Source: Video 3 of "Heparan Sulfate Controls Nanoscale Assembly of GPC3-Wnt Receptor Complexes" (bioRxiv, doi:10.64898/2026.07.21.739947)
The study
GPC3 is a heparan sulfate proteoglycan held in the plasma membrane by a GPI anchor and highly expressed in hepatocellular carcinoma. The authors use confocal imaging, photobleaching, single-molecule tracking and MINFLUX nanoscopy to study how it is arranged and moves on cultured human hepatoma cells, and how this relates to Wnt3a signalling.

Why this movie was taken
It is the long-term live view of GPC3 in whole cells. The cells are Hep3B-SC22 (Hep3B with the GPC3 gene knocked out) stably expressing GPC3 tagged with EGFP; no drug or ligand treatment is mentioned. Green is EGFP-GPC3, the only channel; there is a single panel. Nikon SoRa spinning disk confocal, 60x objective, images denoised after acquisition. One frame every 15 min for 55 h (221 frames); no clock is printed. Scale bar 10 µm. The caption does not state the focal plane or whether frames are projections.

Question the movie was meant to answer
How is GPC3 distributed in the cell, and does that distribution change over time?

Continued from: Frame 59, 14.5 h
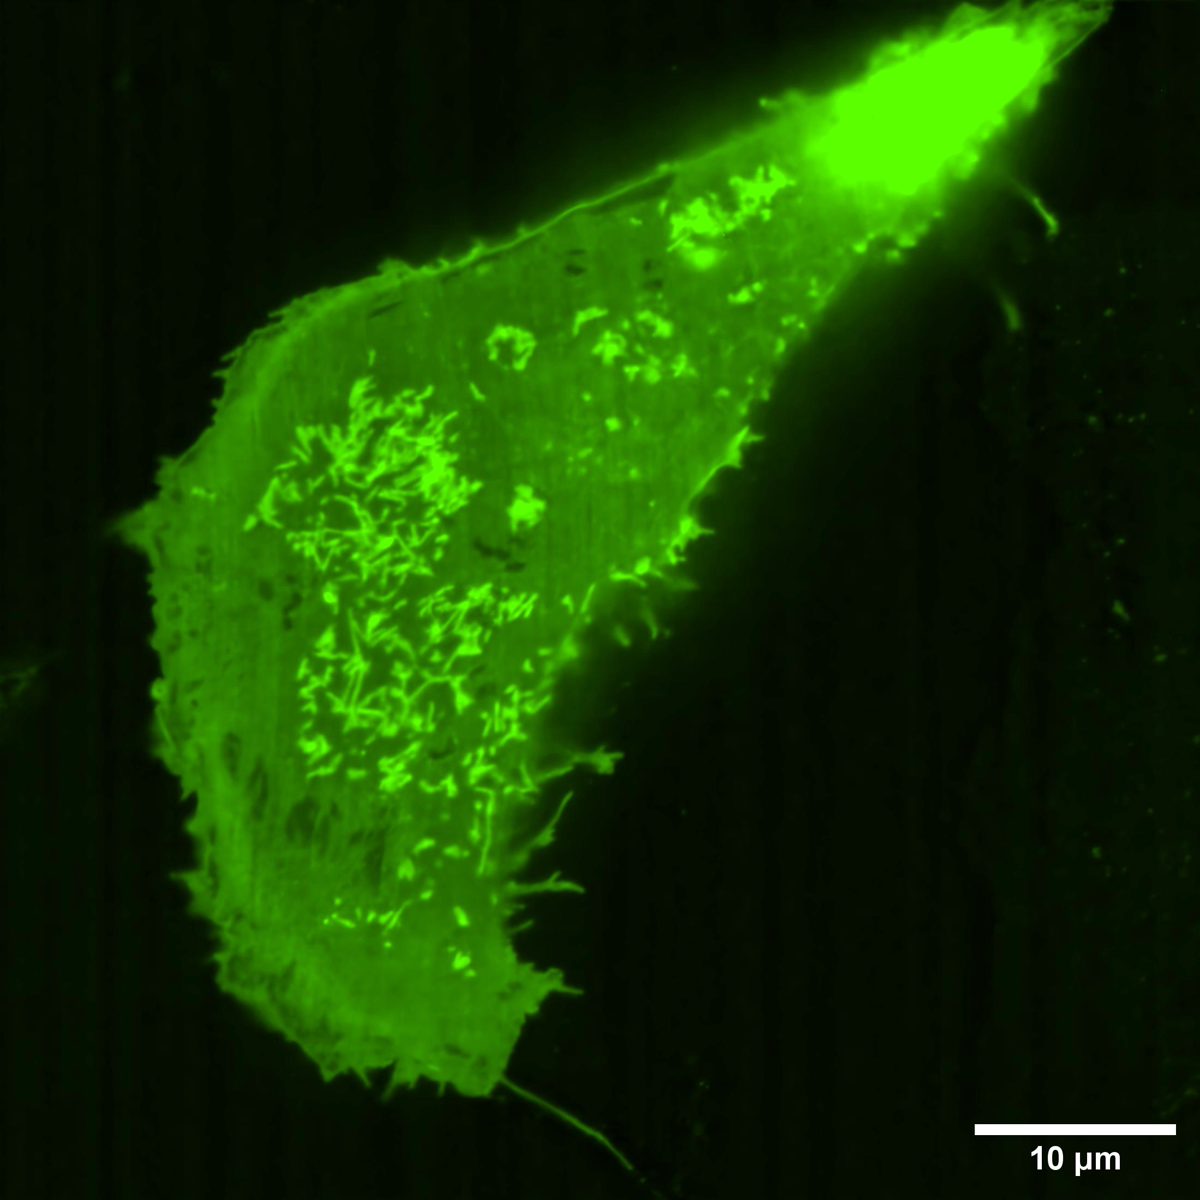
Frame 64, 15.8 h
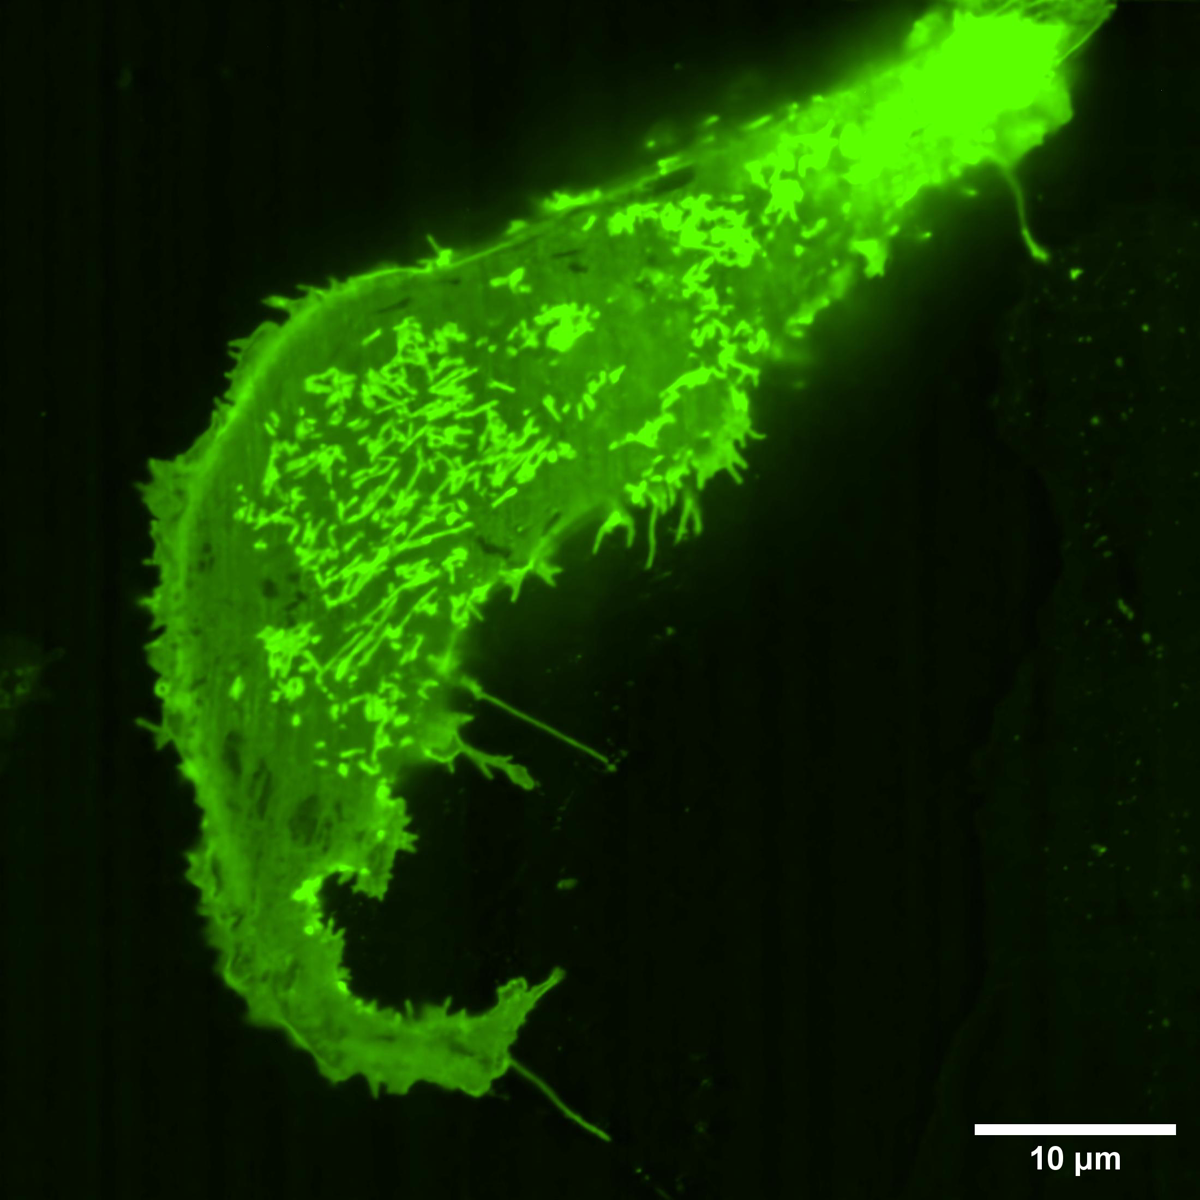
The cell lets go along its lower concave side, leaving a thin curved arm still attached at its far end. The margin pulls back about 7 µm by 14.8 h and 10 µm by 15.0 h, then mostly stalls just short of the persistent dark streaks. Fast recoil followed by a halt fits cortical tension releasing weak adhesions until firmer contacts carry the load, so it mildly supports reading the streaks as adhesions.

Retraction draws out GPC3-coated fibres with fixed tips. One holds throughout; another breaks or slips by 15.5 h, leaving a GPC3-positive remnant exactly where its tip had been. The cell therefore deposits some GPC3-bearing membrane on the substrate. The neck strand that had slackened is no longer visible by 14.8 h, so its anchor probably failed. The other neck strand curls into a hook at that moment and straightens by 15.0 h with its tip about 3 µm away, as if its anchor slipped and then held again.

GPC3 rods near the retracting edge lengthen and line up, perhaps as slack membrane folds under directional tension. Rods also return toward the neck by 15.8 h, and the small ring is gone by 14.8 h.

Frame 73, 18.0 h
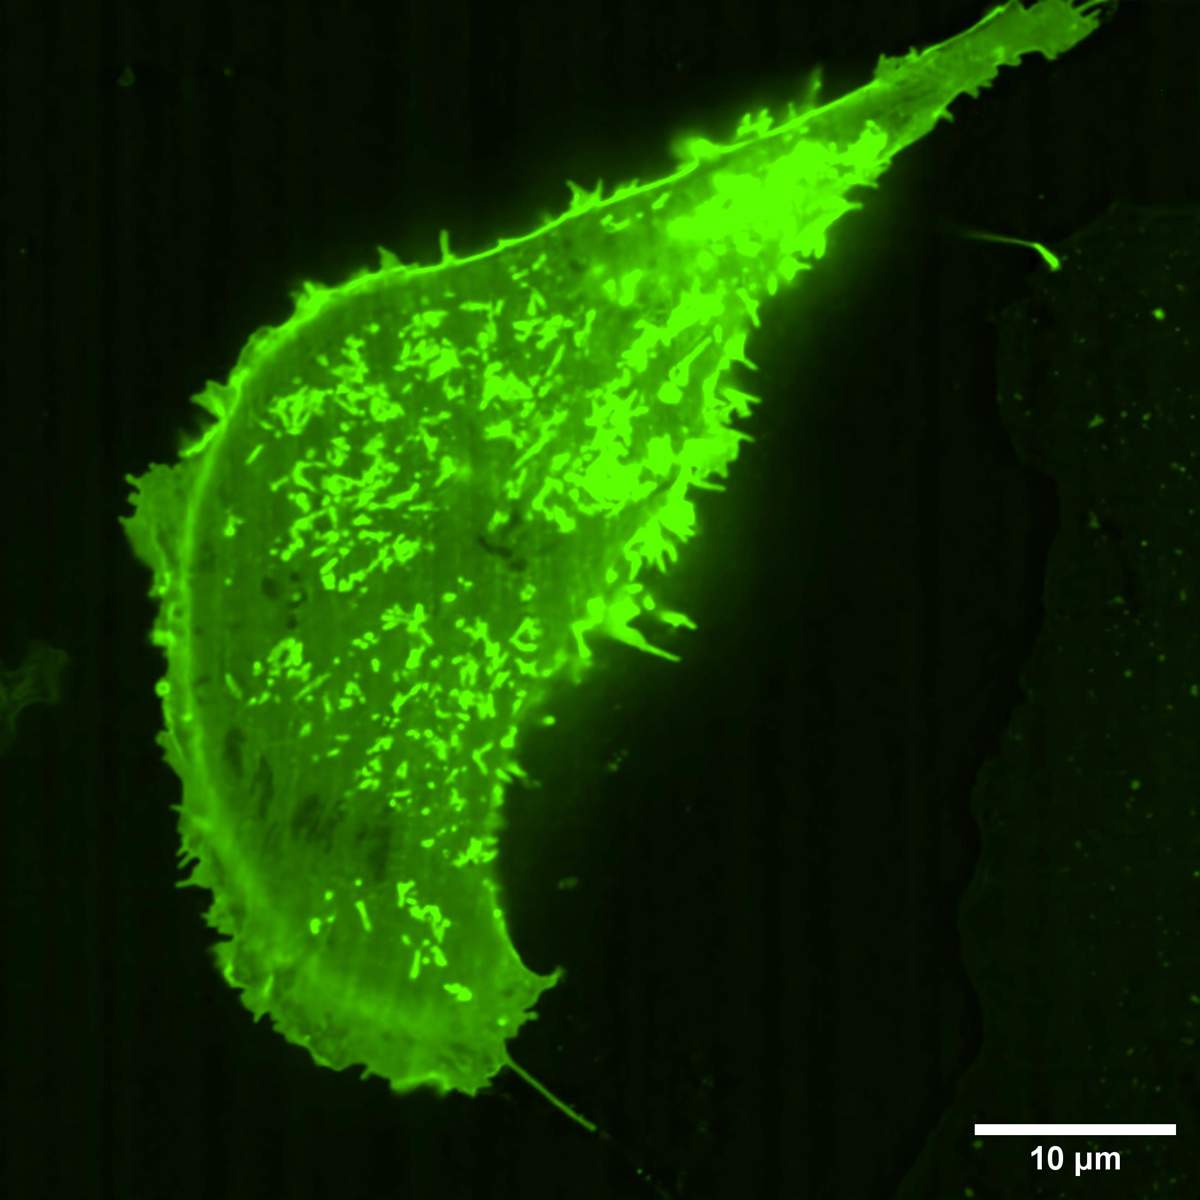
The cell reverses its retraction and rebuilds its lower side, and GPC3 moves with the new surface. Until 17.2 h the concave edge stays hollow, after pulling back further by 16.5 h and stretching one GPC3-coated fibre into a Y, whose far tip stays put while its cell-side branch blurs, probably because it slopes up off the substrate. The gap beside the curved arm then starts to close by 17.5 h, and by 18.0 h the edge has advanced about 7 µm in places over the Y junction, making the arm continuous with the body again. The arm's retained adhesions probably gave the new protrusion a foothold.

Over the same period, the bright neck mass shifts roughly 12 µm toward the body, leaving a thin, flat, GPC3-positive tail. This favours a tall bulk of cytoplasm moving back from the neck over a lasting ruffle, and its return may have helped the re-spreading. GPC3-bearing rods populate the refilled region by 18.0 h, so folds form quickly on newly spread surface. The central dark streaks persist.

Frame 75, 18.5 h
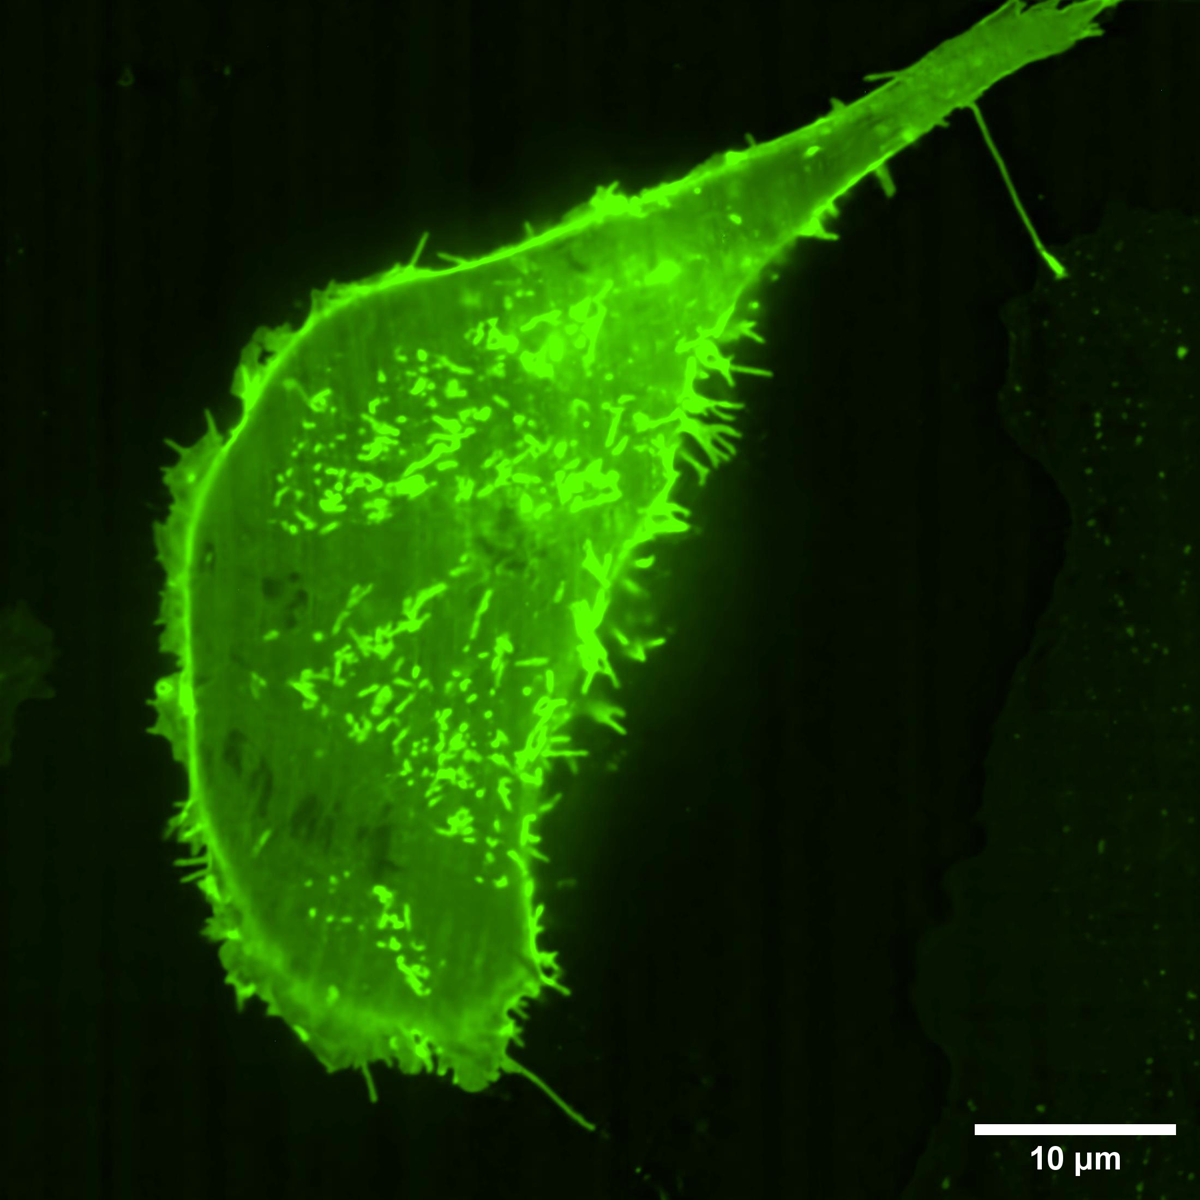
The cell finishes clearing the folded membrane from its neck, and the tall bulk there flattens into the body. The bright mass shrinks by 18.2 h, and by 18.5 h only a soft haze remains at the base of a smooth, narrower neck. Diffuse GPC3 still covers the cleared surface, so the folds left but the protein stayed.

Two short-lived sheets rise and fall on the way. At 18.2 h a compact GPC3-rich patch about 4 µm across, with a thinner flap beyond it, sits on the concave margin, and the tail tip flares. Both are gone by 18.5 h, as expected of actin-driven ruffles; spikes remain on the margin, which pulls back 2–3 µm there. Lower down, that edge advances about 1–2 µm, continuing the re-spreading.

The neck strand keeps its anchored tip, but its cell end now joins the tail. The flare may have caught it, or its root may have slid along. The rear dark streaks hold.

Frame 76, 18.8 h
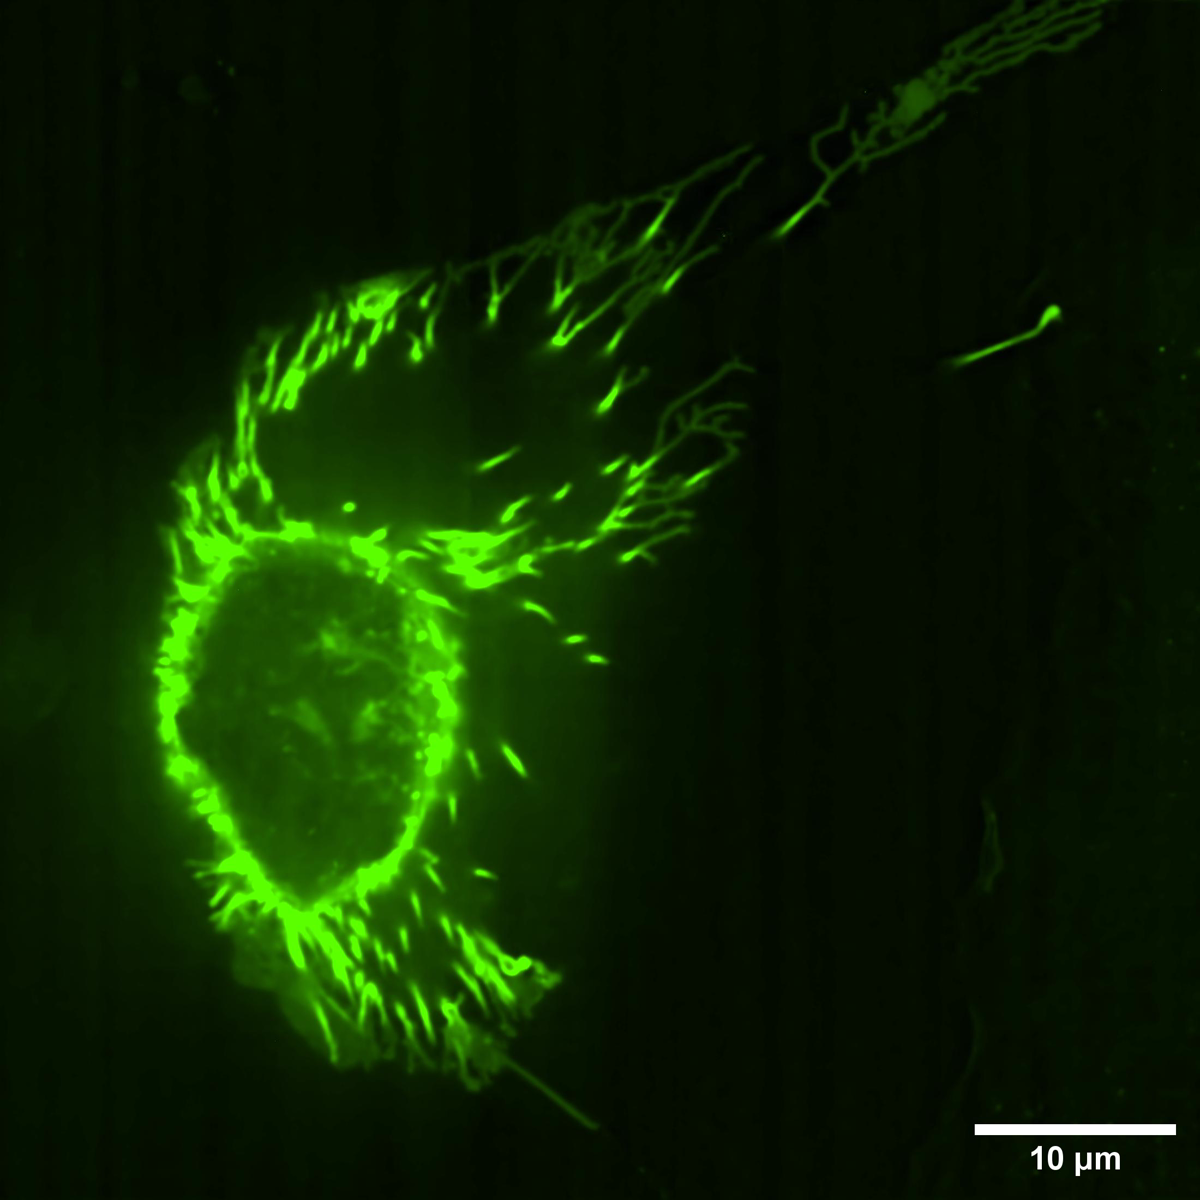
The cell suddenly rounds up, withdrawing its tail and most of its spread area within 15 minutes. A compact base about 15 by 19 µm remains by 18.8 h, surrounded by haze, probably from a taller body above the focal plane. Near-synchronous retraction from several sides suggests mitotic rounding, in which animal cells dismantle adhesions and stiffen their cortex, but without a chromatin marker a stress- or death-related contraction remains possible.

GPC3-coated retraction fibres trace the former outline and branch where the tail lay, so adhesive contacts outlast the retreat. Many appear as short bright segments, as expected if they slope upward through a thin optical section. The neck strand swings toward the rounded cell, its tip shifting only about 2 µm.

GPC3 still marks the cell's edge, now thick and ragged, probably from membrane folded as the spread area collapsed. The dark streaks are no longer recognisable, consistent with adhesion disassembly, though the changed height could also hide them.

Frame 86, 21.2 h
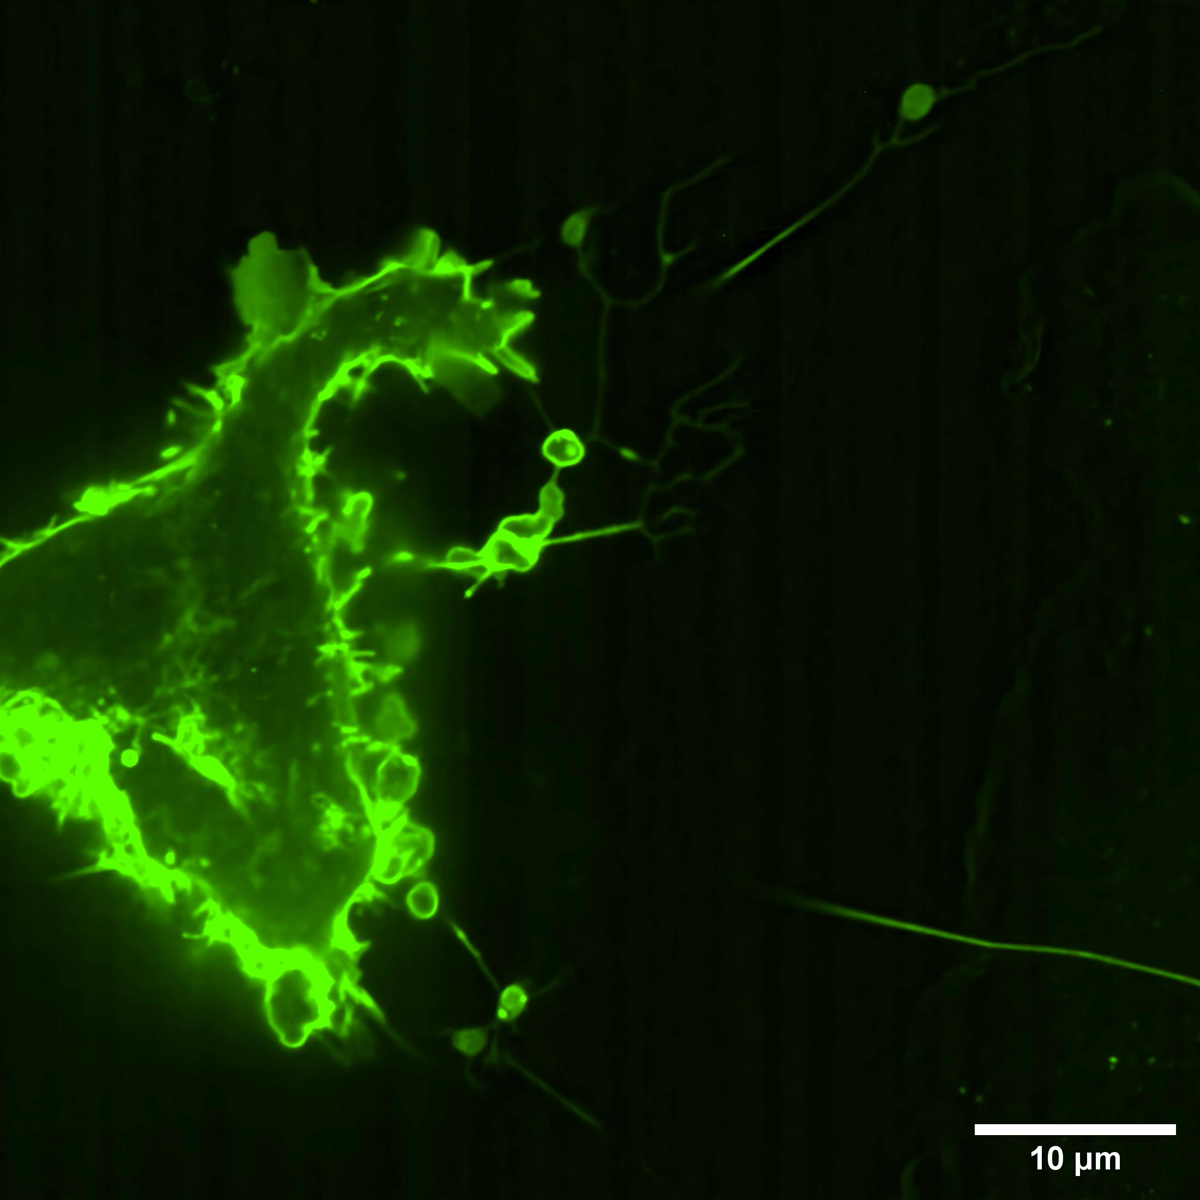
The cell stays rounded for nearly two hours, then blebs violently and re-spreads, which makes death unlikely and strengthens the case for mitosis. Its base shrinks and tilts until 20.5 h; by 20.8 h smooth GPC3-rimmed lobes up to about 10 µm long push out, probably pressure-driven blebs where the cortex weakens, as is common around cytokinesis. By 21.2 h a flat body has formed with a spiky margin and leftover blebs. No furrow or second daughter is identifiable: a faint sheet beside the cell at 20.2–20.8 h is far too dim for a sister and is probably a neighbour. The cell now runs out of the field, so division remains unproven.

The upper arm re-extends over ground still marked by GPC3-coated retraction fibres, which probably guided it. Fibres left behind thin out, while round bodies 1–2 µm wide swell on them, some with a clear lumen and GPC3 rim. The largest swells from 19.0 h where several fibres converge and stays there. This suggests migrasomes, which in other work form at the ends or branch points of retraction fibres (PMC10397319). The former neck strand swings away and is gone by 20.5 h, its anchor evidently lost.

